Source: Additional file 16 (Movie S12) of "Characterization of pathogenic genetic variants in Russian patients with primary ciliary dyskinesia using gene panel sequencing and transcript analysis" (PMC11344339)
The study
The authors examine 21 Russian families diagnosed with primary ciliary dyskinesia (PCD), an inherited disorder of motile cilia, combining clinical examination, high-speed video microscopy of airway cells, gene-panel sequencing and transcript analysis.

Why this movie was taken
It is one of a set with one recording per proband. It shows living ciliated respiratory cells brushed from a 14-year-old boy, homozygous for the LRRC6 frameshift c.79_80del (LRRC6 encodes a dynein arm assembly factor). Cells were suspended in saline under a coverslip and viewed by phase contrast (40X objective), with no stain or fluorescent marker. Single panel, no labels. The camera ran at 124 frames per second and files were viewed in slow motion; the real interval between the frames of this file is not stated, and there is no clock or scale bar. Recordings were made from the top and from the side; which is used here, and whether the brushing was nasal or bronchial, is not stated.

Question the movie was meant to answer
What movement, if any, do the cilia of this patient's cells make, and what are its pattern and coordination?

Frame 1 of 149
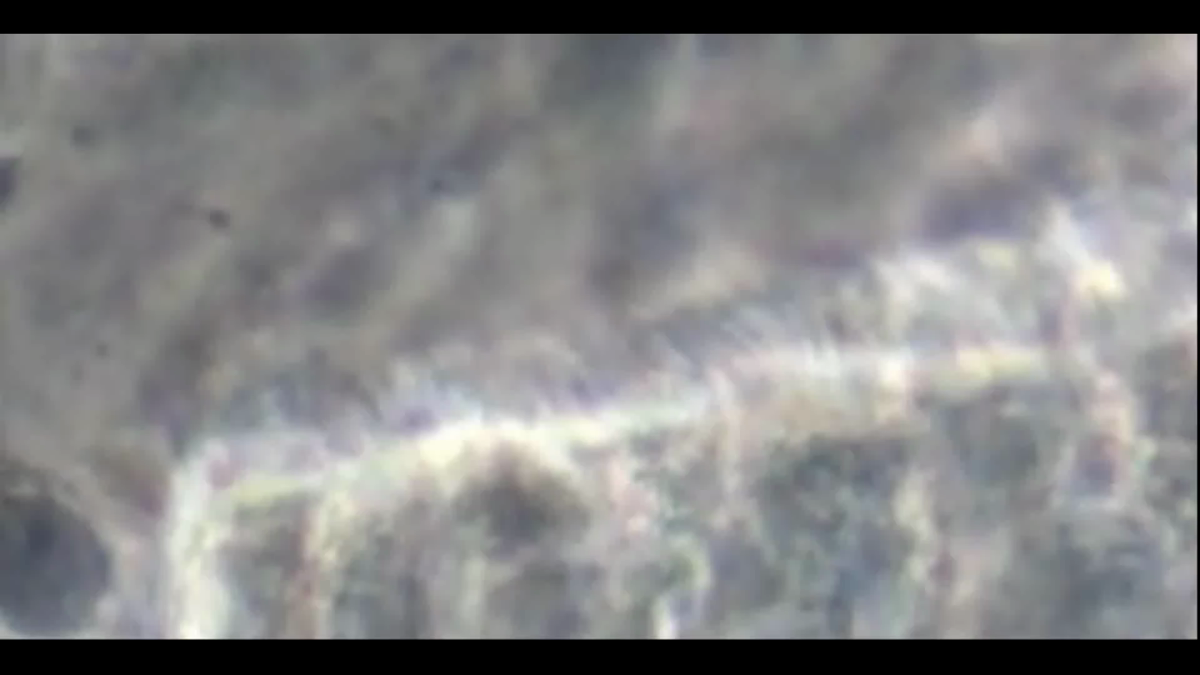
The airway epithelium is a sheet of columnar multiciliated cells, seen here from the side: cell bodies stand shoulder to shoulder below a continuous bright apical border, and a fringe of fine, unstained cilia projects from that border into the saline. Each motile cilium is built on a 9+2 microtubule axoneme. Outer dynein arms supply most of the power and beat frequency, while inner arms shape the bend; in healthy airway, cilia beat roughly ten times a second in coordinated waves that move mucus.

LRRC6 (DNAAF11) works in the cytoplasm, helping to assemble dynein arms before they are carried into the cilium. In other LRRC6 patients, both outer and inner arms are missing and cilia are usually immotile. This boy's early frameshift on both alleles probably removes functional protein, so the movie asks whether any beating remains.

His cells have clearly grown cilia, as expected, since axoneme extension does not require dynein arms. Along the middle of the border the shafts stand as fine, roughly parallel, slanted lines, and farther along the sheet they gather into brighter tufts. The cells look intact and still joined. A single frame cannot distinguish stationary cilia from cilia caught mid-stroke, so motility remains open.

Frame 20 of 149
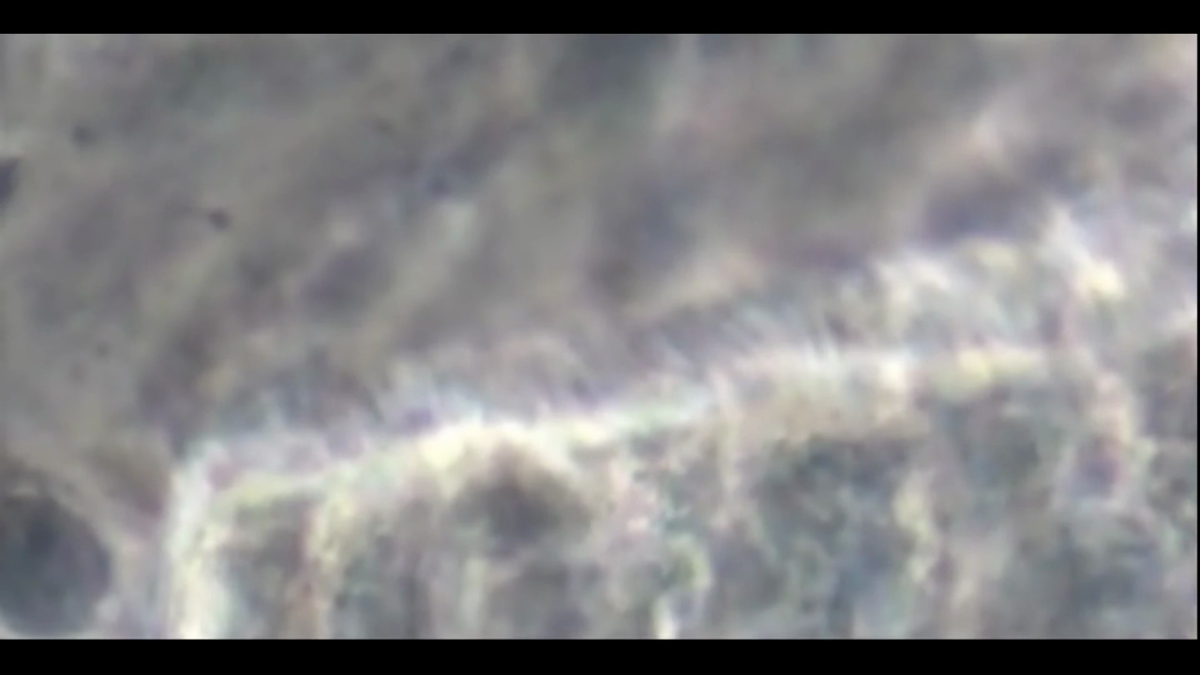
The cilia hold still: each slanted shaft along the middle of the border keeps its angle and spacing, and the brighter tufts farther along keep their outlines, with no bend, recovery stroke or wave passing between neighbouring cells. If the file keeps all the camera's frames, this stretch lasts about 0.15 s, enough for one or two beats of a healthy cilium, but the true interval is unknown, so a slow or occasional twitch is not excluded.

Stillness fits axonemes without working dynein arms. Bending requires dyneins to walk along adjacent doublets; links between the doublets turn that sliding into a curve. Without LRRC6, arms are probably not preassembled, leaving shafts that stand by their own stiffness. Damage or energy depletion from brushing could also stop cilia; the cells still look intact, though that does not prove they have ATP. Small dark specks beyond the fringe barely shift, in much the same direction as the sheet itself, so no current driven by cilia can be made out yet.

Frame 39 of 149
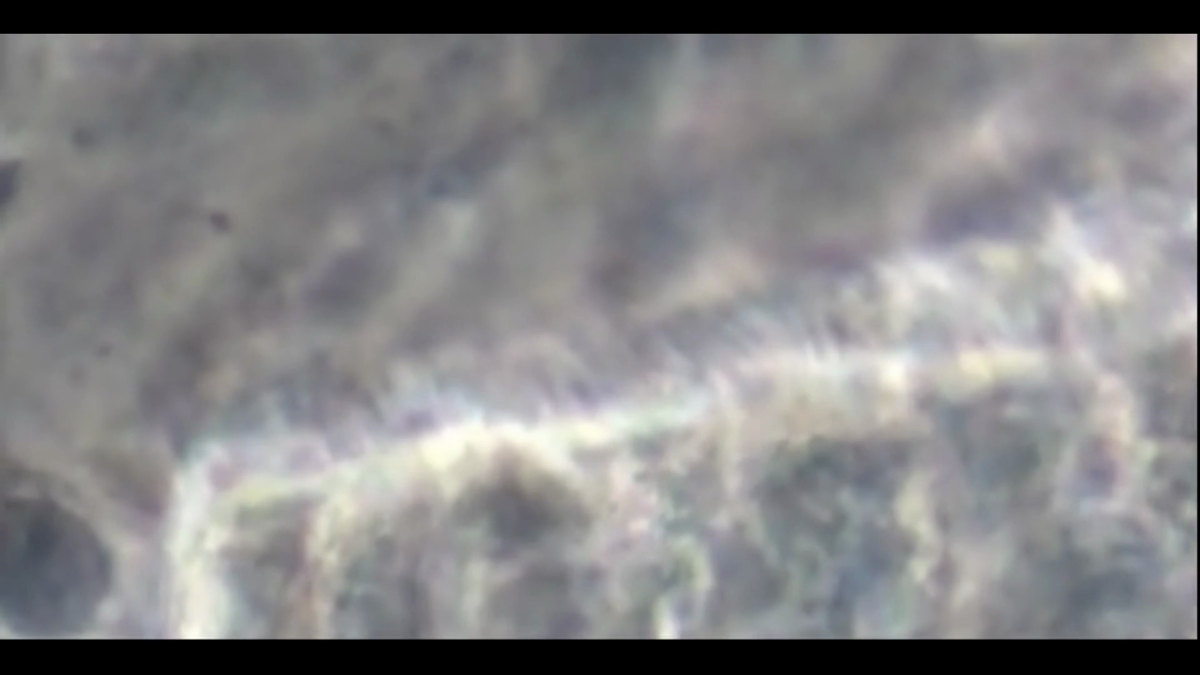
The cilia remain immobile: across the joined cells, the slanted shafts keep their angle and spacing, and the brighter tufts farther along keep their shape throughout the interval, with no stroke, twitch or passing wave. Even the stretch that differs most, around those tufts, shows only slight flicker in brightness and no bending. If every camera frame is kept, stillness now spans about 0.3 s, roughly three beats of a healthy cilium, so normal beating would be hard to miss; a rare or very slow movement still could be.

The stillness is shared by all the cells whose fringe can be followed. That fits a defect carried by every cell, as loss of LRRC6 would be, somewhat better than patchy brushing damage, though energy depletion of the whole strip would look the same. The movie cannot show whether the dynein arms are absent; that remains an inference from the genotype.

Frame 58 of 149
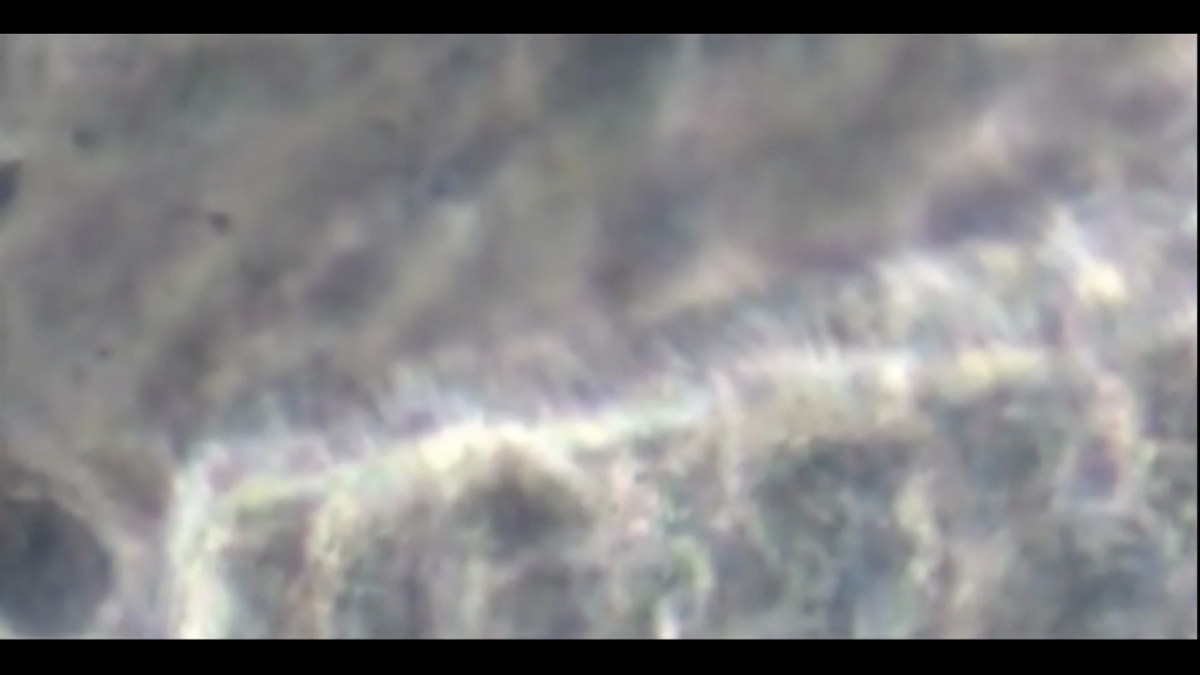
The cilia still do not beat. Across the joined cells, each traceable shaft keeps its angle and each tuft its outline, and only faint brightness flicker remains. If every camera frame is kept, stillness now spans nearly half a second, four or five beats of healthy airway cilia, and the pose holds through the interval as well as at its ends, so a regular beat that happened to return to the same pose is unlikely.

The lack of even a small quiver shows how complete the arrest is, but not which arms are missing. Cilia without both arm types are usually immotile, as expected without LRRC6, yet a patient lacking mainly the outer arms through DNAH5 also had fully immotile cilia (PMC13256310), and cultured cells missing both arm types through CFAP300 loss could keep a minimal residual movement (PMC12347484). Cilia like these could not propel mucus, so clearance in this boy's airways would probably depend largely on coughing. Energy depletion remains untested.

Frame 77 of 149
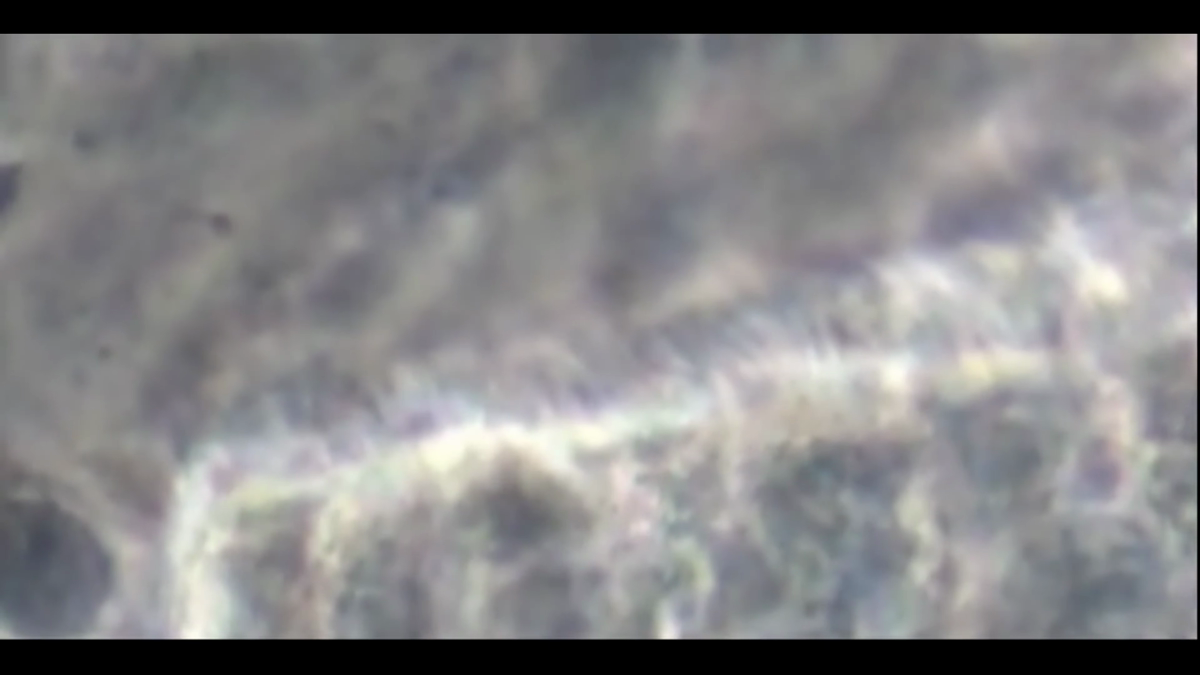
The cilia stay immobile: the slanted shafts along the middle of the border and the curved, brighter tufts farther along keep the same pose throughout the interval, with only faint brightness flicker. If every camera frame is kept, stillness now spans about 0.6 s, roughly six healthy beats. With no stroke there is no beat pattern or coordination between cells to assess.

The held curve of the tufts need not mean active force. Shafts without dynein arms could simply rest bent, perhaps pressed together or stuck by mucus. Cilia that have arms but lack ATP could also freeze in a curve, because dyneins without ATP grip the neighbouring doublet in rigor. The still pose therefore cannot separate these causes; the genotype makes missing arms the likelier one.

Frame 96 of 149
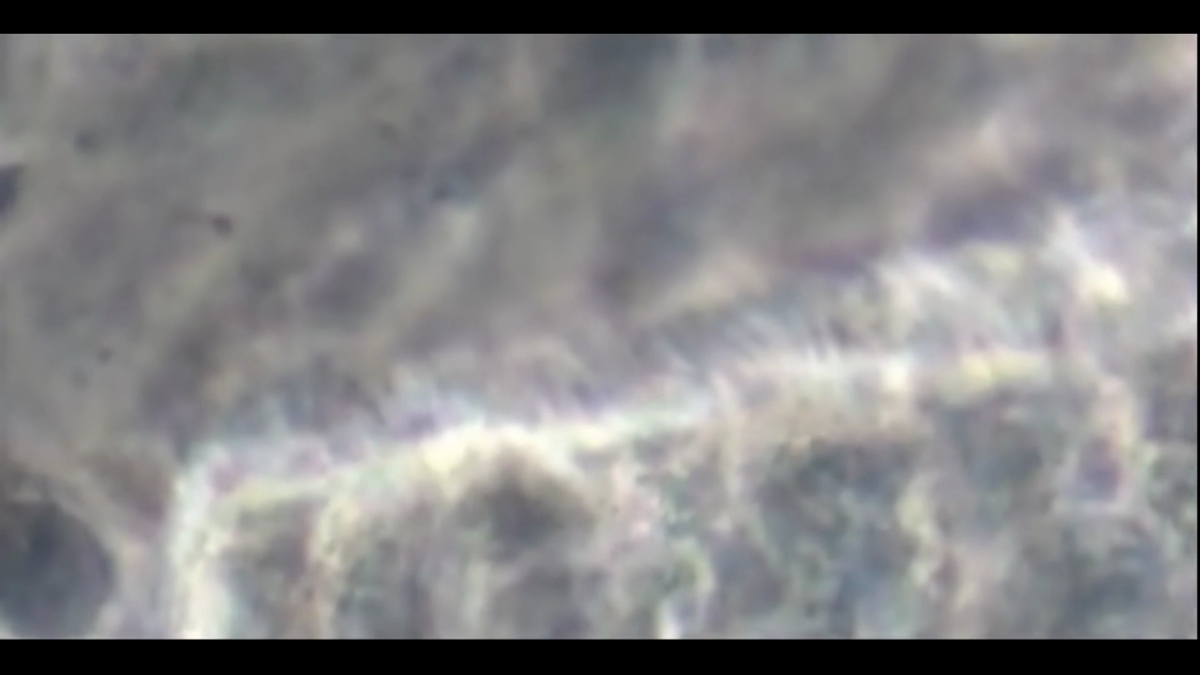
The cilia remain immobile. The short, slanted shafts at the apical border and the curved tuft beside them keep the same angle and outline throughout the interval, and the remaining differences are no larger than brightness flicker between neighbouring frames. If every camera frame is kept, the fringe has now been still for almost 0.8 s, seven or eight beats of healthy airway cilia.

The shafts do not sway passively either. A cilium without motors is still a flexible rod, and nearby beating would probably stir the saline enough to rock its tip. What does move since the start is the whole scene: the sheet creeps slowly, carrying its fringe unchanged, and the specks beyond it creep in nearly the same direction, toward the sheet, and about a third to a half farther. That smooth, shared drift is probably movement of the preparation or slow saline flow rather than a current made by these cilia, and it gives no hint of active cilia just out of view. Mucus holding the tips could also damp small movements. Less than a second is too short to judge whether the cells are metabolically active, so energy depletion stays open.

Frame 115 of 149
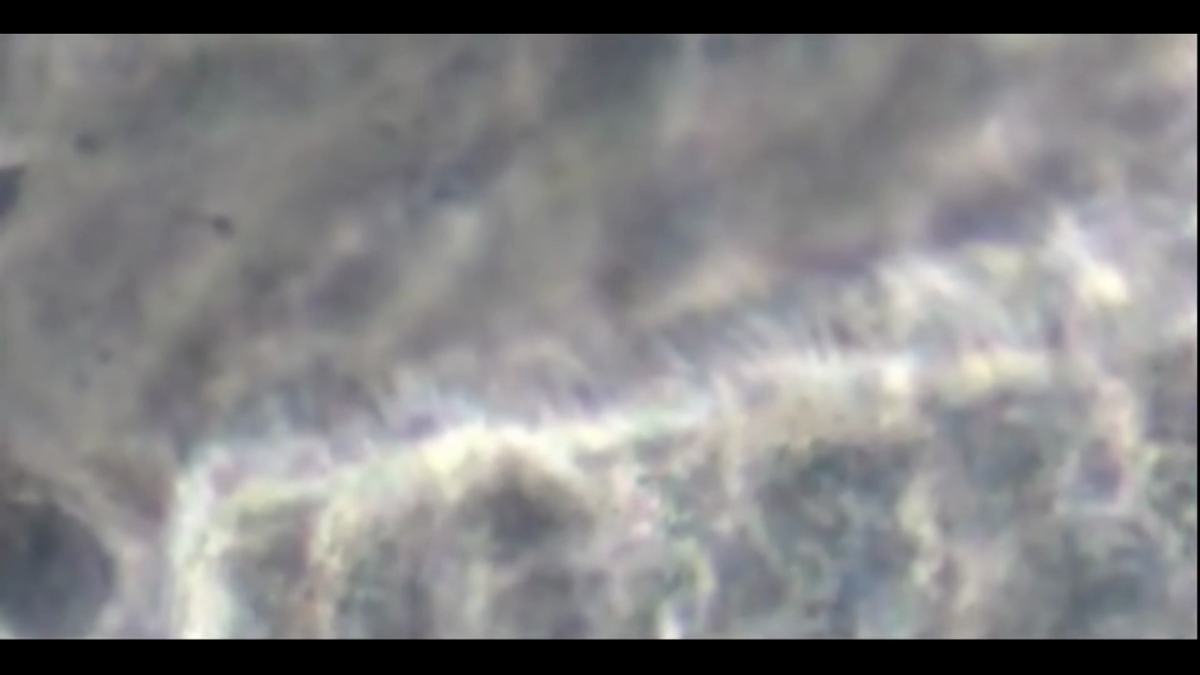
The cilia remain immobile: along the part of the border where individual shafts can be followed, and in the tufts beside it, angles and outlines hold throughout the interval. The border above the domed cell, where the fringe is fainter, shows only brightness flicker and no stroke. If every camera frame is kept, stillness now spans about 0.9 s, roughly nine healthy beats.

The shared slant of the shafts is not evidence of coordination. In other ciliated epithelia, the flow that cilia generate helps basal bodies refine a common orientation, and in the airways of mice lacking Lrrc6 the basal feet point in all directions (PMC10273532). Here the slant may reflect basal body alignment set by planar polarity, or simply shafts leaning together at rest. A side view of the shafts cannot show which way their basal bodies face, so any loss of alignment in this boy's cells remains unknown.

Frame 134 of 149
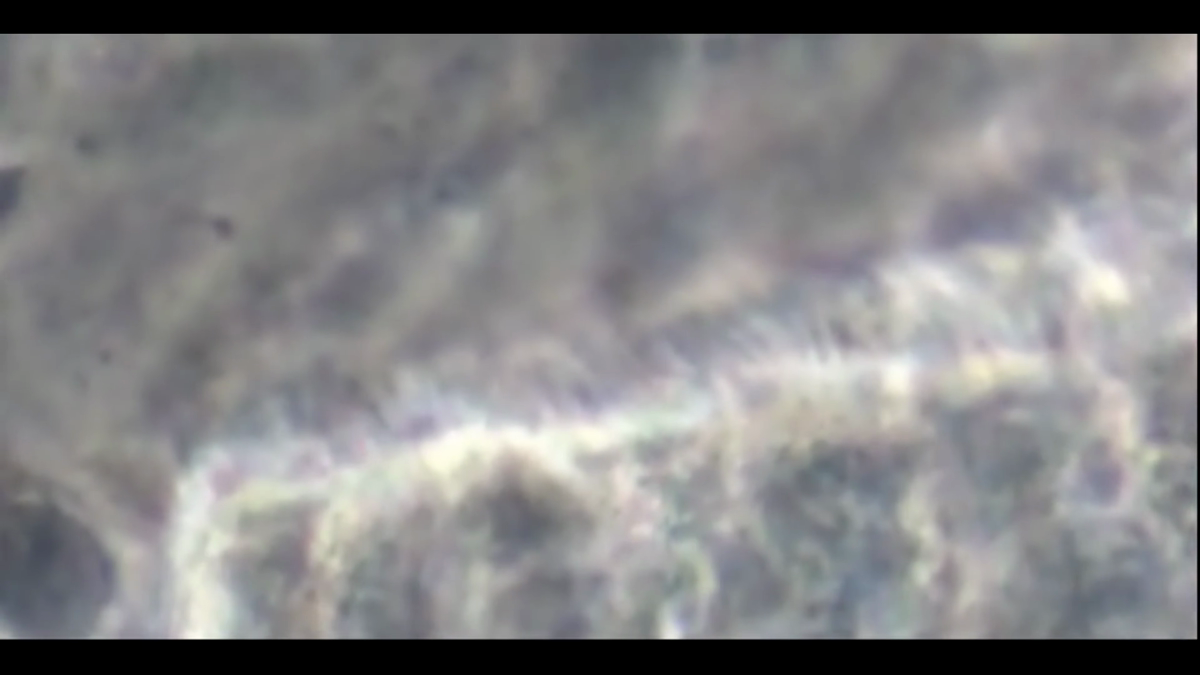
The cilia remain immobile: the slanted shafts and curved tufts keep their pose throughout, and nothing exceeds faint flicker. If every camera frame is kept, the stillness now spans about 1.1 s, roughly ten healthy beats, so the answer for this strip is no visible movement, and therefore no pattern or coordination to describe.

That uniform stillness helps narrow the likely kind of defect, but only partly. In other PCD patients, radial spoke head loss gives a rotating beat (PMC11011699), and faults in CCDC39 or CCDC40, which set the axoneme's repeat spacing, give a stiff, flickering one (PMC11274998), so a fringe at rest fits these less well. Arrest is expected when both arm types are lost, as with assembly factors such as LRRC6, but cilia lacking mainly the outer arms can also stop, and DNAH11 variants range from almost static to hyperkinetic (PMC7690114). Arrest after brushing could look the same here; electron microscopy or staining for arm proteins such as DNAH5 would test arm loss directly, and regrown cells in culture would help exclude sampling damage.

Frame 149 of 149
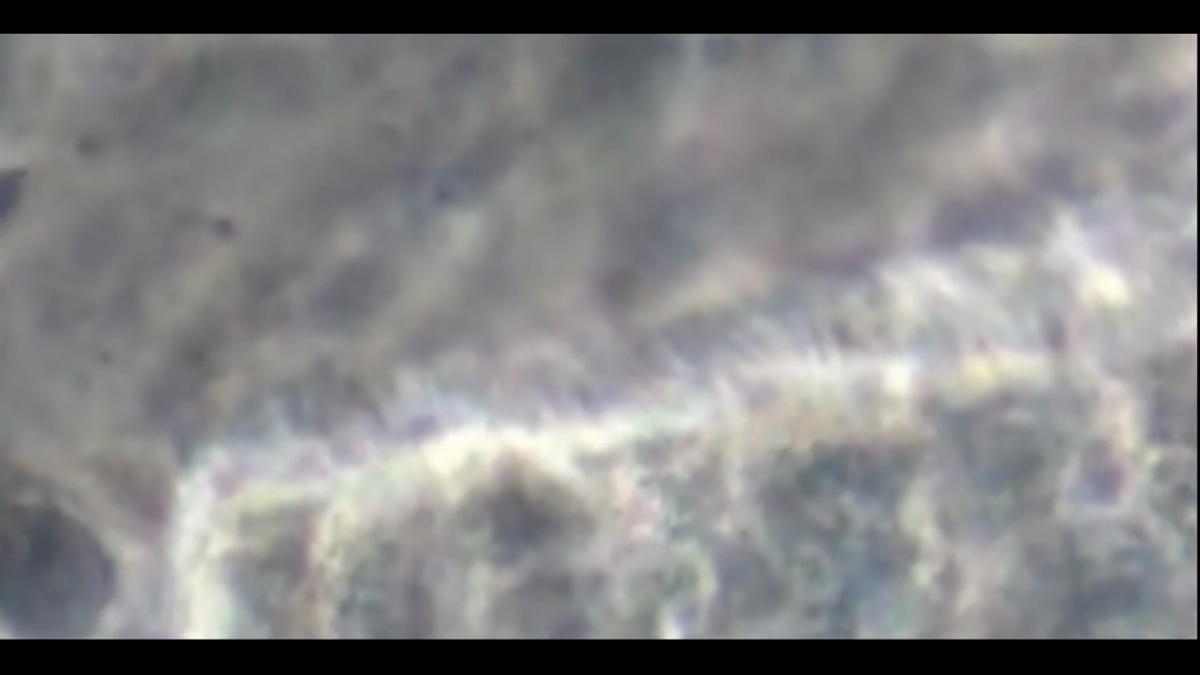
The cilia stay immobile to the end of the recording: the slanted shafts and the curved tufts beside them keep their angles and outlines, with only faint flicker. If every camera frame is kept, the movie covers about 1.2 s, roughly twelve healthy beats, so its answer for this strip is static cilia with no residual twitch that can be resolved. Rarer movement, or movement on other cells, remains possible.

The likeliest chain is loss of LRRC6, failed cytoplasmic assembly of both dynein arm types, and axonemes that grow to form a fringe but cannot bend. The same assembly pathway serves other motile axonemes. In other LRRC6 patients, left-right organ placement is often randomised because embryonic nodal cilia fail to drive flow, and sperm can be immotile. Whether either applies to this boy cannot be seen here, and arrest from energy depletion or sampling is still not excluded by this movie alone.

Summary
Airway multiciliated cells clear mucus when dynein arms make axonemal doublets slide and links between them convert the sliding into bending. LRRC6 helps assemble those arms in the cytoplasm before they enter the cilium. This boy's cells built a fringe of cilia, but it did not beat. Slanted shafts along the middle of the border and the tufts farther along kept their pose from frame 1 to frame 149, about 1.2 s if every camera frame was kept, or roughly twelve healthy beats. The cells stayed joined, with no visible change in shape.

The only clear movement is a slow drift of the whole scene. The sheet and its fringe move together by roughly a tenth of the fringe's height over the movie, while the specks beyond the fringe, and a detached round cell at the end of the strip, drift in nearly the same direction and somewhat farther. This is smooth transport, not evidence of beating. The likeliest explanation for the stillness is failed assembly of both dynein arm types, inferred from genotype; the movie cannot show the arms. The loss need not be total: in mice without Lrrc6, only some arms were missing, yet ependymal cilia hardly moved (PMC10273532).

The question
The cilia that can be followed make no visible movement, so they have no beat pattern and no coordination to assess. The movie answers this clearly for the strip in view: once the drift is allowed for, shaft angles and tuft outlines match from start to end, and a regular shared sway of even about one percent of the fringe's height would have stood out. In another patient's recording from the same study, the cilia repeat their stroke about every 12 frames, so if both files were made the same way this one is long enough for about twelve such beats. It answers only partly for the patient. One strip was recorded, the true interval is unknown, small twitches of single cilia could be lost at this resolution, and rare twitches could fall outside the recording. The cause is not answered: LRRC6 loss fits, but loss of the outer arms alone, energy depletion or brushing damage could also stop cilia.

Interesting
1. The specks drift farther than the sheet, about a third farther for most of them. The sheet may be partly held by the glass or by neighbouring tissue while slow flow under the coverslip carries looser material past it; weak flow from distant cilia is less likely but possible. I am confident of the drift, not its cause. Tracer beads followed at several distances from the sheet, with and without ciliated cells, would help separate these.

2. Some shafts stand separately in parallel, while others gather into curved tufts. Mucus may bind tips together, or immotile cilia may simply collapse against one another. The difference is moderately clear, the cause uncertain. Washing with a mucolytic and re-imaging, then scanning electron microscopy, would test it.

3. The fringe is fainter and harder to resolve above the domed cell than along the middle of the border. Cilia there may be sparser or shorter, or only out of focus; I have low confidence in a real difference. A focus series, or acetylated tubulin staining with cilium counts and lengths per cell, would decide.

